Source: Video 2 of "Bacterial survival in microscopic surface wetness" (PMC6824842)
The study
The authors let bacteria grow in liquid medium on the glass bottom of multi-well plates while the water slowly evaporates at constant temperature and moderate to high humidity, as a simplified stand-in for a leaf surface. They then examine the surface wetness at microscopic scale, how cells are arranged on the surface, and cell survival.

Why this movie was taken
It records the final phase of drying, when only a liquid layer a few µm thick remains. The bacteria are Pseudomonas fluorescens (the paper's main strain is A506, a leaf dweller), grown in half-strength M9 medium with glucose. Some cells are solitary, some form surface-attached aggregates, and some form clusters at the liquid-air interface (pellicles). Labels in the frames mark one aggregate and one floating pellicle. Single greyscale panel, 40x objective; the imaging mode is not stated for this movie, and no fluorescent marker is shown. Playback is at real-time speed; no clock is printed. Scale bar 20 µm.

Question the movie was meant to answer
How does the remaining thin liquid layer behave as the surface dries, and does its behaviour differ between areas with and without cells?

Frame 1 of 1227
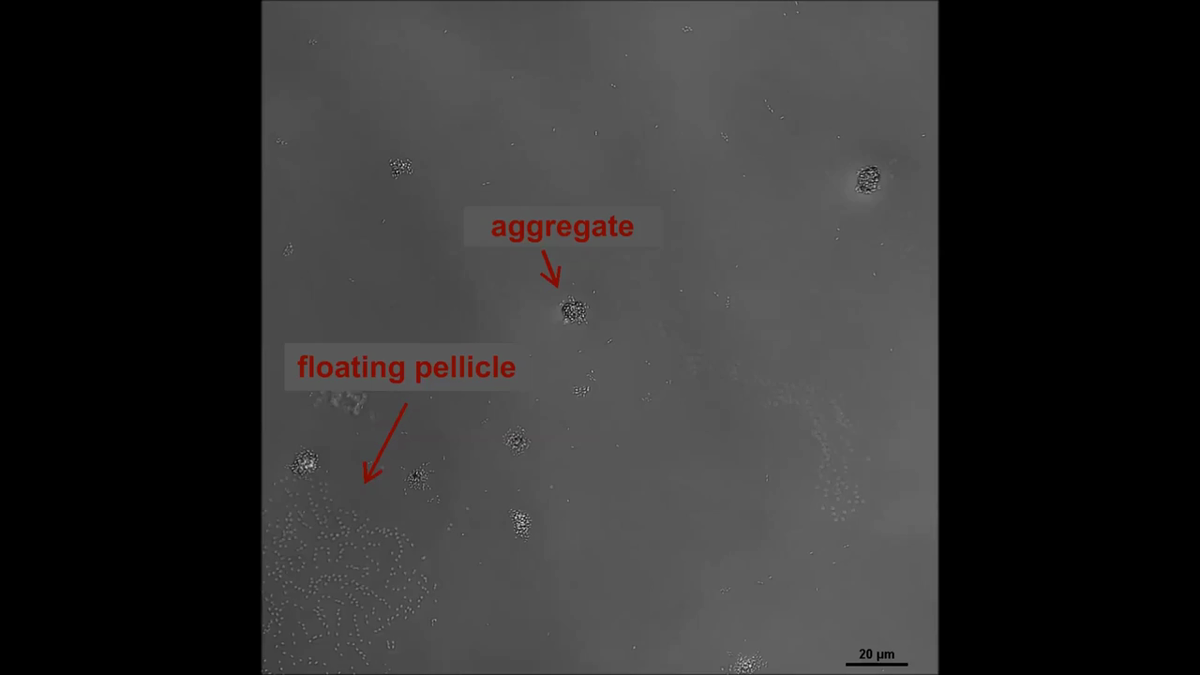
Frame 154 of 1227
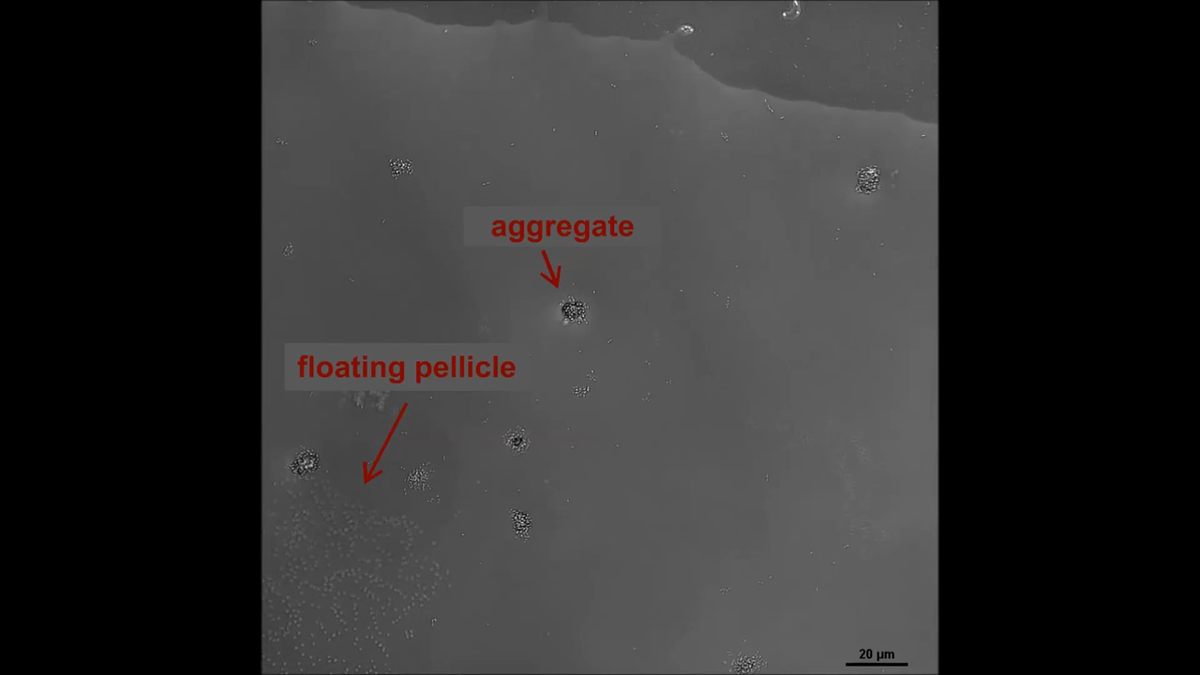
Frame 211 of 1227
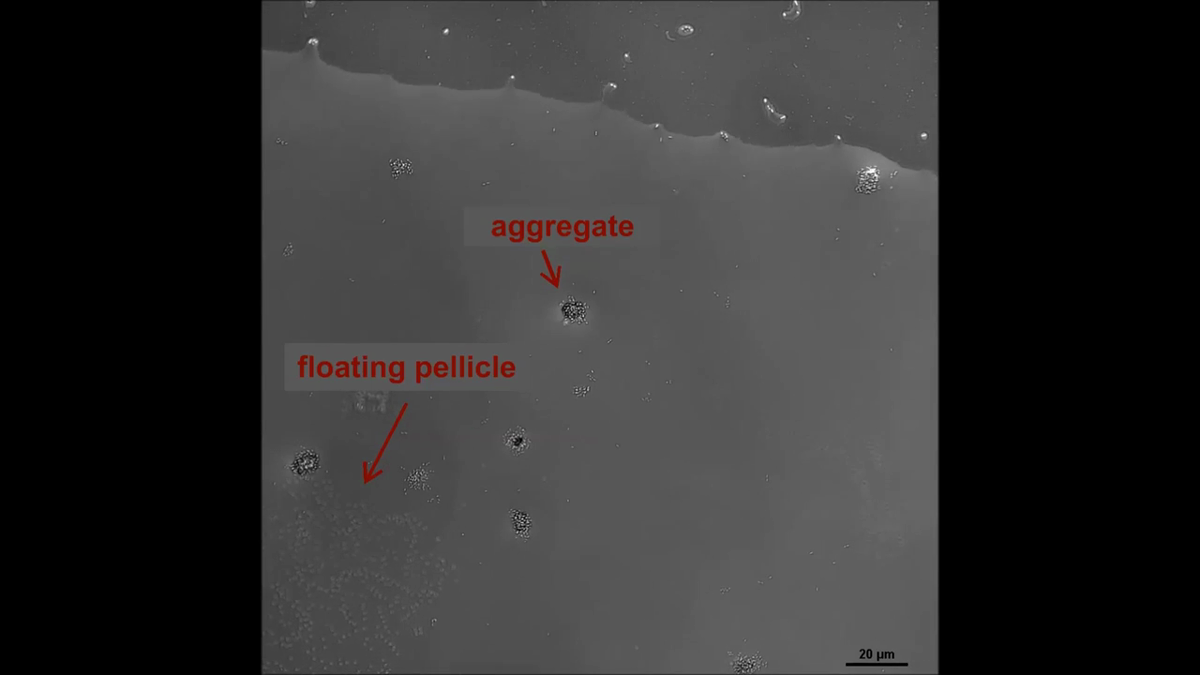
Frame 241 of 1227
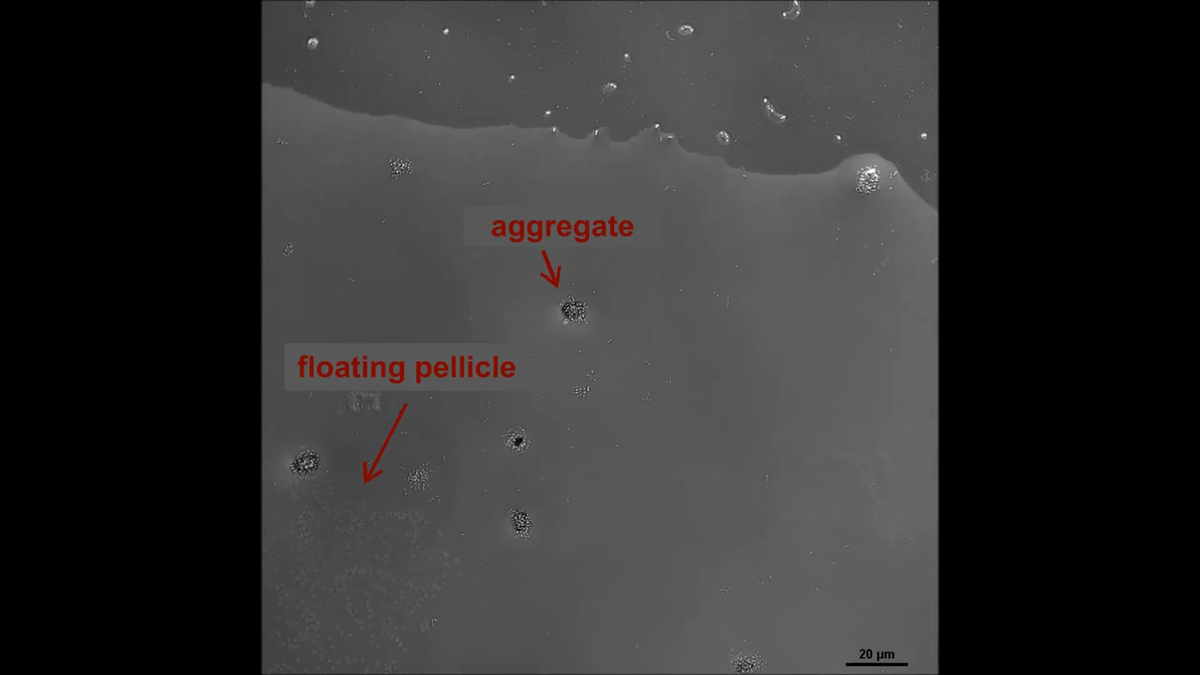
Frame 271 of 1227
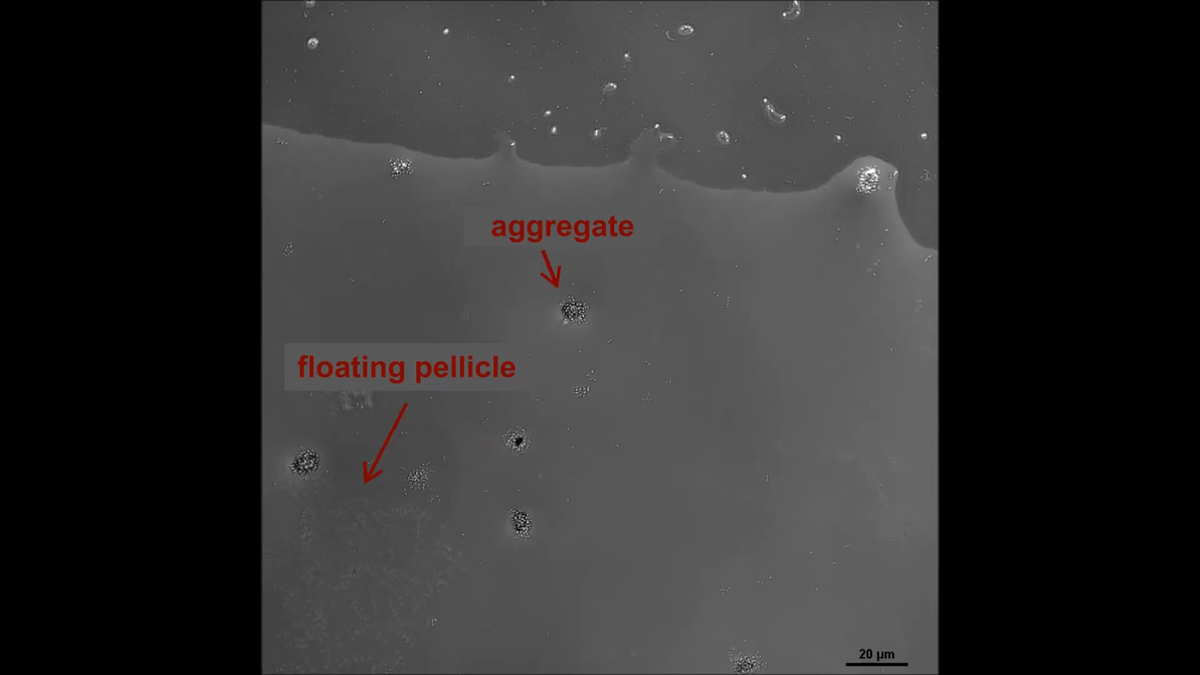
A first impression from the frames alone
Aggregates hold a dark core that grows slowly, then vanishes abruptly while the cells stay in place. Frames: one aggregate beside the pellicle has a dark core at frame 1 that is gone by frame 35. Its neighbour's core widens to about frame 271 and is gone by frame 310; the notes place the loss within about three frames near 280. The marginal aggregate clears near frame 408. Cell outlines remain and the liquid edge is still tens of µm away. Inference: slow growth followed by a jump looks like a threshold in the shape of the liquid surface, such as a dry aggregate top that reflooded, a trapped bubble that collapsed, or a cap that flipped between two menisci. If tops really emerge into air before the front arrives, inner cells of an aggregate could be exposed first and then rewetted, a cycle the background does not mention.

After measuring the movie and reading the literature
Drying liquid snaps off some bacterial clumps early
In a thin drying water layer, a dark spot builds up on some bacterial clumps and then vanishes within a few video frames, before the drying edge arrives, apparently because the liquid surface had caught on the clump and jumped free; whether the clump top was ever dry is untested.

When a bacterial culture dries on glass, the last liquid retreats as a front and leaves droplets on clumps of cells. The first reader saw dark cores in clumps still under the film that grew and then vanished. This is real but not general: 3 of 8 clumps in the main movie lose a core abruptly, and growth beforehand is seen in two. D and H are the strongest one-step brightenings in the field. Surrounding cells do not shift, and the front is about 90-110 µm away.

The event recurs in 2 of 2 other front movies: two clumps in Video 1 and 26 of 99 dots in Video 3. In Video 3 release came before local drying at all 22 sites where both could be timed.

Three tests are missing. Film height over a clump was not measured; the sign of the surface deformation could not be settled; and there is no bead movie, so nothing shows that cells rather than any particle are needed.

What is seen is that wide shading vanishes with each release, so the liquid surface itself changes. In Video 1 a neighbour darkens as the first clump lets go. In Video 3 releases sweep down the field (rho 0.975). In the main movie a floating pellicle blurs and then sharpens while attached cells stay in focus, meaning the surface rises before it falls. D and E do not darken again on final thinning. The surface catching on a clump and then letting go explains these well.

What is inferred is that the film floods a dry top. A steep but wet surface could also look black, and a bursting bubble is less likely but not excluded. Some measurements weaken the picture. Most clumps show no detected release. Lead times vary from 50 to 588 frames, and order follows front arrival less tightly (rho 0.80) than position. A second pellicle nearer the front was already sharpening when H released. Thickening was measured in one movie only, and no viability marker is present.

The source paper describes pinning at the passing front; I found no mention of this earlier release in the passages read or in Figures 1 and 2 and its supplements. Closure of small holes in liquid sheets is known, so I rate this a new case of a known kind. Fast height maps over single clumps, with bead controls, would decide it.

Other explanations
1. Surface switches between two fully wet shapes, top never dry (about 0.3). For: fits all measurements. Against: only the near-black core, which a steep wet slope could give.
2. Gas bubble that grows and bursts (about 0.12). For: slow growth, sudden loss, very dark core. Against: order across 26 sites and one handover between neighbours. Not excluded.
3. Focus or illumination step (<0.01). Against: local, unsynchronised events; attached cells sharp; global mean steady.
4. Video compression or repeated frames (<0.02 as whole cause): may explain E's intermediate value, not events in 3 of 3 files; 3 identical steps of 408.
5. Cells rearranging (<0.05). Against: 0 px shift in 3 of 3 jumps.
6. Salt crystal dissolving (<0.05). Against: wide shading disappears at the same step.

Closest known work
Nearest opened: PMC6824842 (source, passages). Same movies; pinning at the front is reported. Left as new: capture and release of the surface on some aggregates ahead of the front.
PMC8076497 (review, same group, opened in passages): repeats pinning; its hysteresis concerns salt deliquescence.
PMC6786997 (opened in passages): states that holes small relative to sheet thickness contract and preserve the sheet; free sheet simulation, no particle, substrate or bacteria.
PMC8582251 (search result only, not opened): force to detach a particle from an interface; no drying film or cells.
PMC4725831 (search result only, not opened): film thickness and bacterial motility; its opening mentions no release event.
Searches in checks found no report of this event; they cover titles and abstracts of open papers only.

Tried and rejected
Dimple-versus-collar test: front segmentation in Video 3 failed (dry fraction stuck at 0.02-0.06) and droplet shading had no consistent sign; dropped. First Video 3 detector gave 10 of 99 dots, replaced by one demanding quiet frames before and after (27 detections, one site twice, so 26). Ranking all Video 1 brightenings mixes in the front. Local background as thickness proxy was uninformative. My earlier statement that all three main jumps fall on the rising side is narrowed: firm for D and E, weaker for H. Frame rate was not available, so times are in frames.

